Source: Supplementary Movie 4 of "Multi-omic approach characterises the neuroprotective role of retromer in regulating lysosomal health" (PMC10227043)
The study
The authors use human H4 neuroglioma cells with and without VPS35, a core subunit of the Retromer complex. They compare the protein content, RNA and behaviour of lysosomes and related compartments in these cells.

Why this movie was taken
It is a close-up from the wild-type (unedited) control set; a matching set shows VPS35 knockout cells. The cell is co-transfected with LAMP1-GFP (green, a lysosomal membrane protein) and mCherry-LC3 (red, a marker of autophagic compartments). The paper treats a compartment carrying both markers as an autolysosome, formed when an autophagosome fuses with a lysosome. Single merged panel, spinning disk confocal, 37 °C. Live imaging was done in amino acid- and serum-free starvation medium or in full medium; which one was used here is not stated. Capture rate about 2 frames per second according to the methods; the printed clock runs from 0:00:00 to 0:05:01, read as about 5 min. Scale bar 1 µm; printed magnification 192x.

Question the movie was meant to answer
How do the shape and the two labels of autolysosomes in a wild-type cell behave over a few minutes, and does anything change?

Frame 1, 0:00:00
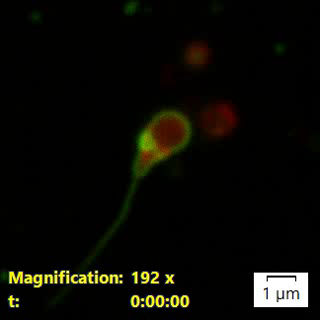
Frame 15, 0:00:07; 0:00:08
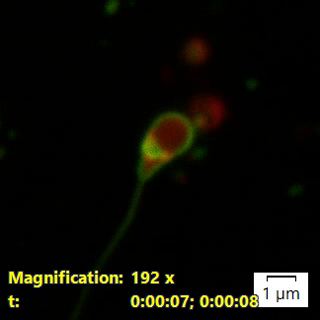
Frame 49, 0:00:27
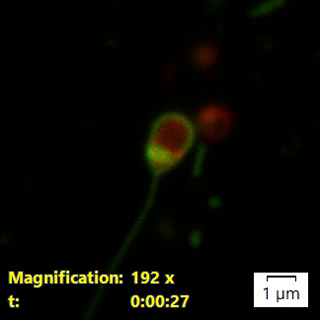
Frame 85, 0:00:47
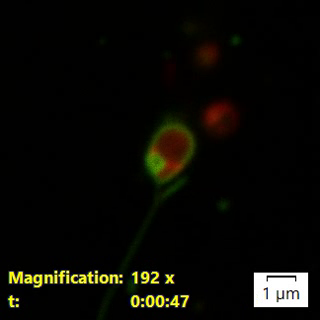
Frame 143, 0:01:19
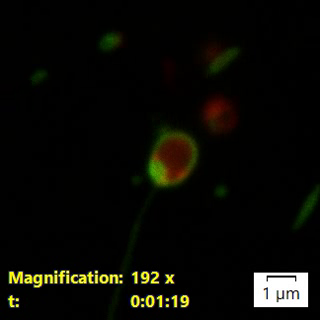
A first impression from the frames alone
A LAMP1-filled compartment deforms and moves for five minutes without merging. Seen: it is brighter than the rim and mostly filled, and its centre dims only at times (about 0:47 and 4:45). It changes from round to lens, partition, cap and plug but keeps a boundary with the LC3 lumen. Established: a simple lysosome should show a LAMP1 ring if optically resolvable, and LAMP1 should spread quickly over a continuous membrane. In common LAMP1-GFP constructs the GFP faces the cytosol. Inference: a filled signal suggests stacked or intralumenal LAMP1 membrane, or a deep invagination enclosing cytosolic-side GFP. That could be microautophagy-like uptake of the organelle's own membrane or stalled fusion. A small compartment blurred by the optics could also look filled.

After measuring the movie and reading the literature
Bright LAMP1-filled body stays distinct on autolysosome
In one autolysosome of one wild-type cell, a soft, evenly filled LAMP1-bright body stays optically distinct for five minutes; whether it lies inside the organelle or is docked on it was not settled, and filled LAMP1 vesicles are common in this cell.

What could not be tested comes first: neither the membrane arrangement nor exchange between body and rim can be read from these movies. Bleaching, a lumenal dextran or tomography would be needed. Everything below concerns one organelle in one wild-type cell.

The organelle has a round red vacuole with a thin LAMP1 rim, a pole with brighter LC3 signal, and one LAMP1-bright body at that pole. I segmented the body in 533 of 540 frames. It is about twice as bright as the rim without trend, and both fade together by about a quarter. It is soft, going through lens, cap and plug, and bulges out when the organelle becomes a dumbbell around 2:08-2:26.

It looks filled. Its deepest hole never exceeds 12%, while the same measurement finds a 74% hole in the vacuole. A simulated simple shell this size would look hollow, though the blur was assumed. The reported dimming amounts to a few percent. Looking filled is ordinary here: 51% of 282 similar-sized detections in this cell do, and 76% of 148 in the knockout cell.

Inside or outside? In 9 of 11 time windows red runs across the body and ends just inside the green edge, much as at the free vacuole wall. In the last two a red tail defeats the test. The one other green-and-red organelle counted in this cell does the opposite: its green half extends half a micrometre past the red. That shows the test can separate the arrangements, and also that the pattern did not repeat. Other results speak against an LC3-free packet within the lumen: the mCherry dip is weak, red at the GFP peak is 0.85-1.33 of the lumen, the body bulges, and a tubule grows from its edge.

I narrowly favour a packet of LAMP1-bearing inner membrane within a shared envelope (0.45) over a docked lysosome that itself holds LC3 (0.37). Microautophagy or stalled fusion is untested; no uptake, neck or pinch was seen. "Without merging" holds only optically.

Fig. 7d shows this organelle and its bright pole, but marks only tubules and carriers; the passages read discuss only tubulation and fission. The nearest opened paper, PMC11151102, shows tagged LAMP1 and LC3 on small intralumenal vesicles after drug treatment. Membrane clusters taken in whole and slow fusion are also published. What remains is a single large, persistent, deformable body of unproven position, with 0 of 1 clear match in a knockout cell: a new case of a known kind, of modest interest.

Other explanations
(1) A separate membrane-rich and probably LC3-positive lysosome docked on and indenting the vacuole: about 0.37. For: bulging at frames 231-262, tubule at its edge, weak mCherry dip, second organelle, common filled vesicles. Against: red reaches the far side in frames 1-394, explained only if it holds LC3 or blur adds red; smooth outline in many frames. (2) Deep invagination with cytosolic-side GFP, active microautophagy, or stalled hemifusion: about 0.12. For: brightness and persistence. Against: no neck, uptake or pinch seen; untested otherwise. (3) Ordinary small hollow lysosome blurred by optics: about 0.06. Against: size and simulation, no hole. For: 51% of 282 free wild-type objects of 0.28-0.8 um2 (detections over sampled frames, so the same vesicle recurs) look filled and 29% hollow; in the KO 76% of 148 look filled. Bleed-through is not the cause: the GFP-only pseudo-colour carries about 0.2 red, but the mCherry-only movie was used for the red tests.

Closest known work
Nearest opened: PMC11151102 (passages): monensin/nigericin-induced microautophagy; tagged LAMP1 and LC3 enter intralumenal vesicles in live SIM. Same: LAMP1 in the lumen together with LC3. Differs: drug-induced, enlarged lysosomes, small fast-moving vesicles. What would be left as new is only one large (about 0.8 um), persistent, deformable body on a tubulating autolysosome with no inducing drug reported, with position unproven. PMC10014584 (opened): STING vesicle clusters taken whole into Lamp1-EGFP lysosomes; the cargo is recycling-endosome membrane and LAMP1 marks the host. PMC11498936 (opened): slow heterotypic endosome-lysosome fusion over 90-250 s in visceral endoderm; larger organelles and mixing completes. PMC12085569 (abstract only): hemifusomes by cryo-ET. PMC7004041, PMC2577128 (abstracts only): intralumenal membranes in late endosomes are standard. PMC6697732 (abstract only): autolysosome tubulation.

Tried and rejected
Strong hollow-centre phases: not found. Lasting growth by fusion of the small vesicle at about 2:00-2:10: mean area 0.50, then 0.79 at frames 240-262, then 0.55 um2, so not claimed. Exchange from bleaching: body and rim fade in parallel, uninformative. Filled look as unique to this body: rejected. Red/green correlation within the body is 0.02-0.31 by window and does not settle topology. The red-edge test fails after frame 394. Docked small vesicle as a control: judged only by eye from contours at frames 199-227.

